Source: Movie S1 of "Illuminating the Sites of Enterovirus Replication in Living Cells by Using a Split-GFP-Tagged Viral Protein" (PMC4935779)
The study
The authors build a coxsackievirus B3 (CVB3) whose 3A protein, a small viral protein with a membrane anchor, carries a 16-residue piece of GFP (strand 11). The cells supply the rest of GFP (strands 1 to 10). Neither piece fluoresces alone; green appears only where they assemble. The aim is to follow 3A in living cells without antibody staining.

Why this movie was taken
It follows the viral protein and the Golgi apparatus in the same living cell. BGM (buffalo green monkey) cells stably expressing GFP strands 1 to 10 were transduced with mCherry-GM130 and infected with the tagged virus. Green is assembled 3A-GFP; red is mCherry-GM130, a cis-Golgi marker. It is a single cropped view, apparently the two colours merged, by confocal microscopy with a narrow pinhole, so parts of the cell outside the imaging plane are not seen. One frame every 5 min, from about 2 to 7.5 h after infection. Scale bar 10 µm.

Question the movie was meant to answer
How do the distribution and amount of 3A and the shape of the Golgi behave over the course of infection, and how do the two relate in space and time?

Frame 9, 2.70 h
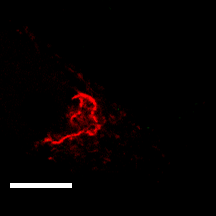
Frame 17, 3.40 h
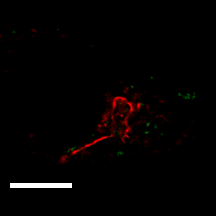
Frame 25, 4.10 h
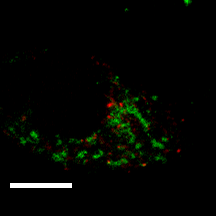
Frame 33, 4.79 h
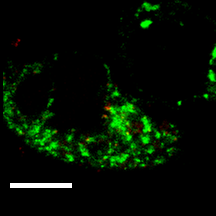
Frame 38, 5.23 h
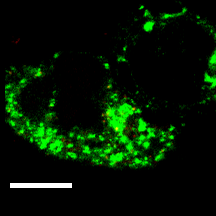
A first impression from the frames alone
3A forms strands that parallel the ribbon on one side and outlast it. Frames: at 3.57 h 3A lies inside the curved GM130 loop and on the nuclear side of the arm. By 3.83 to 4.01 h it makes a continuous strand several micrometres long beside GM130 fragments, and another strand runs along the loop's outer side to about 4.18 h. 3A thus briefly has a ribbon-like form after cis-Golgi continuity is gone. Inference: 3A may load a trans-Golgi or TGN layer that keeps its shape longer than the cis face, or ER sheets that follow the ribbon. Other CVB3 work reports later foci on trans-Golgi membranes [PMC6561026]. A polarised, stepwise takeover of the stack would be more specific than 3A simply replacing the Golgi.

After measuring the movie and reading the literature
Viral protein strands briefly flank the breaking Golgi
In one infected cell, viral protein 3A formed a line several micrometres long beside a straight piece of the Golgi and kept that shape for roughly 25 minutes after the Golgi piece had broken into dots, but which membrane carried it, and whether it truly prefers one side, could not be established.

The membrane carrying these strands is untested: the movie has only a cis-Golgi marker and one plane. The one test of side preference that could be run did not beat chance. Random lines through the same cell were as one-sided as the Golgi arm in 12-21% of placements while the bias lasted. The first reader's 'on one side' is therefore a description of 1 arm, not an established polarity.

What is seen is still real. In the single GM130-labelled cell of this movie, the straight arm is 9.6 µm long at 3.40 h, is breaking by 3.48 h, and is in pieces under 1 µm by 4.01 h. Beside it 3A grows from a spot into a line, 7-11 µm long at 4.01 h depending on threshold, and is in short pieces by 4.10 h. At first almost all nearby 3A lies on the nuclear side, 0.6-0.8 µm away; later it lies on both. Inside the loop 3A is also denser than on the ribbon at 3.57-3.66 h. Offsets in different directions exclude a uniform channel shift. Overlap with GM130 is below controls at moderate thresholds but not at the lowest.

The outer strand has a different history. It assembles from spots already outside the loop, moves inward, and is still visible at 4.44 h. It is poor evidence for a layer inherited from the ribbon.

For the arm I lean to 3A on trans-Golgi-derived membrane (about 35%), chiefly because EM of the same virus and cells shows replication tubules continuous with the trans-Golgi network. Membrane along the nucleus is nearly as likely (30%): bright field puts the strand against the nuclear rim, and ER-connected 3A foci are known. Aligned new tubules (20%) and chance (15%) remain.

None of 3 labelled cells in Movie S2 gives a clean repeat, although its quality makes that weak. Rhinovirus disperses cis and trans markers alike at early times, giving no support to a durable trans layer.

The source paper already reports 3A beside, rarely on, GM130 and suggests an origin in an unlabelled Golgi compartment; Fig. 5B shows the early arm strand without comment. PMC6561026 supplies the mechanism. What remains new is small: the growth and roughly 25-minute persistence of one strand beside one broken Golgi arm. Layer-by-layer takeover of the stack is a hypothesis needing trans-Golgi and ER markers in three dimensions.

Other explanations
1. Perinuclear ER, or replication membrane confined between Golgi and nucleus: about 30% for the arm. For: in the Fig. 5B bright-field merge at 40 min the arm strand lies against the lower nuclear rim; peripheral 3A foci are ER-connected in PMC6561026. Against: no comparable strand on the rest of the rim; starts as a spot on the intact arm and keeps the arm's direction. For the outer strand, coalescing ER-linked spots are my first choice (about 50%).
2. New replication tubules aligned by existing cell architecture (for example microtubules) with no cisternal template: about 20%. For: 3A on bundles of tubules in Fig. 4. No test separates this from 1 or from the leading reading.
3. Chance alignment of spots or a plane change: about 15%. For: 12-21% of random lines are as one-sided; single plane; 1 example. Against: the arm-region green pattern correlates 0.60-0.75 between successive frames, and the line is long by frame 24. Uniform channel shift is excluded.
4. Apparent outlasting from loss of red. Total red falls from about 122,000 (frame 17) to 78,000 (frame 24), so dimming contributes, but the remaining red is clearly punctate; GM130 continuity outside the plane is not excluded.

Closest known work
Nearest: PMC6561026 (opened, relevant sections read): same virus and cells, live imaging then volume EM. Same: 3A beside GM130 during Golgi loss, replication clusters connected to the trans-Golgi network, peripheral foci connected to ER. Left as new: only the live growth of a micrometre-long strand and its persistence after GM130 breaks, in 1 cell.
PMC4935779 (source, opened): same cell; 3A beside but not on GM130 and a non-cis Golgi origin suggested; strand visible in Fig. 5B but not described.
PMC4178721 (opened, passages): rhinovirus 16; from 3 h the cells highest in 2C show dispersal of both GM130 and TGN46; fixed cells, so does not resolve minutes, and gives no support to a long-lived TGN.
PMC6372799 (opened, passages): transfected CVB3 3A against GM130, TGN46 and an ER marker in fixed cells; 3A targeting needs ACBD3; no time course.
PMC7600424 (opened, passages): live ER and Golgi reporters in CVB infection; Golgi dispersal; no 3A strands in passages read.

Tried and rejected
Uniform channel misregistration: rejected. Display threshold as the cause of the GM130 break: rejected with three thresholds. Green saturation: absent. Side preference as a rule: not supported; random-line control P 0.12-0.21 in frames 15-21, sensitive to axis placement, and 3A also lies outside the loop and later on both sides of the arm. Below-chance overlap with GM130: holds at threshold 50, weakly at 80, not at 25. Whole-Golgi shift and lag correlation: best shifts varied, so no evidence that 3A copies the earlier ribbon. Nuclear edge from the green channel: circular because the strand is itself the edge; Fig. 5B bright field used instead.

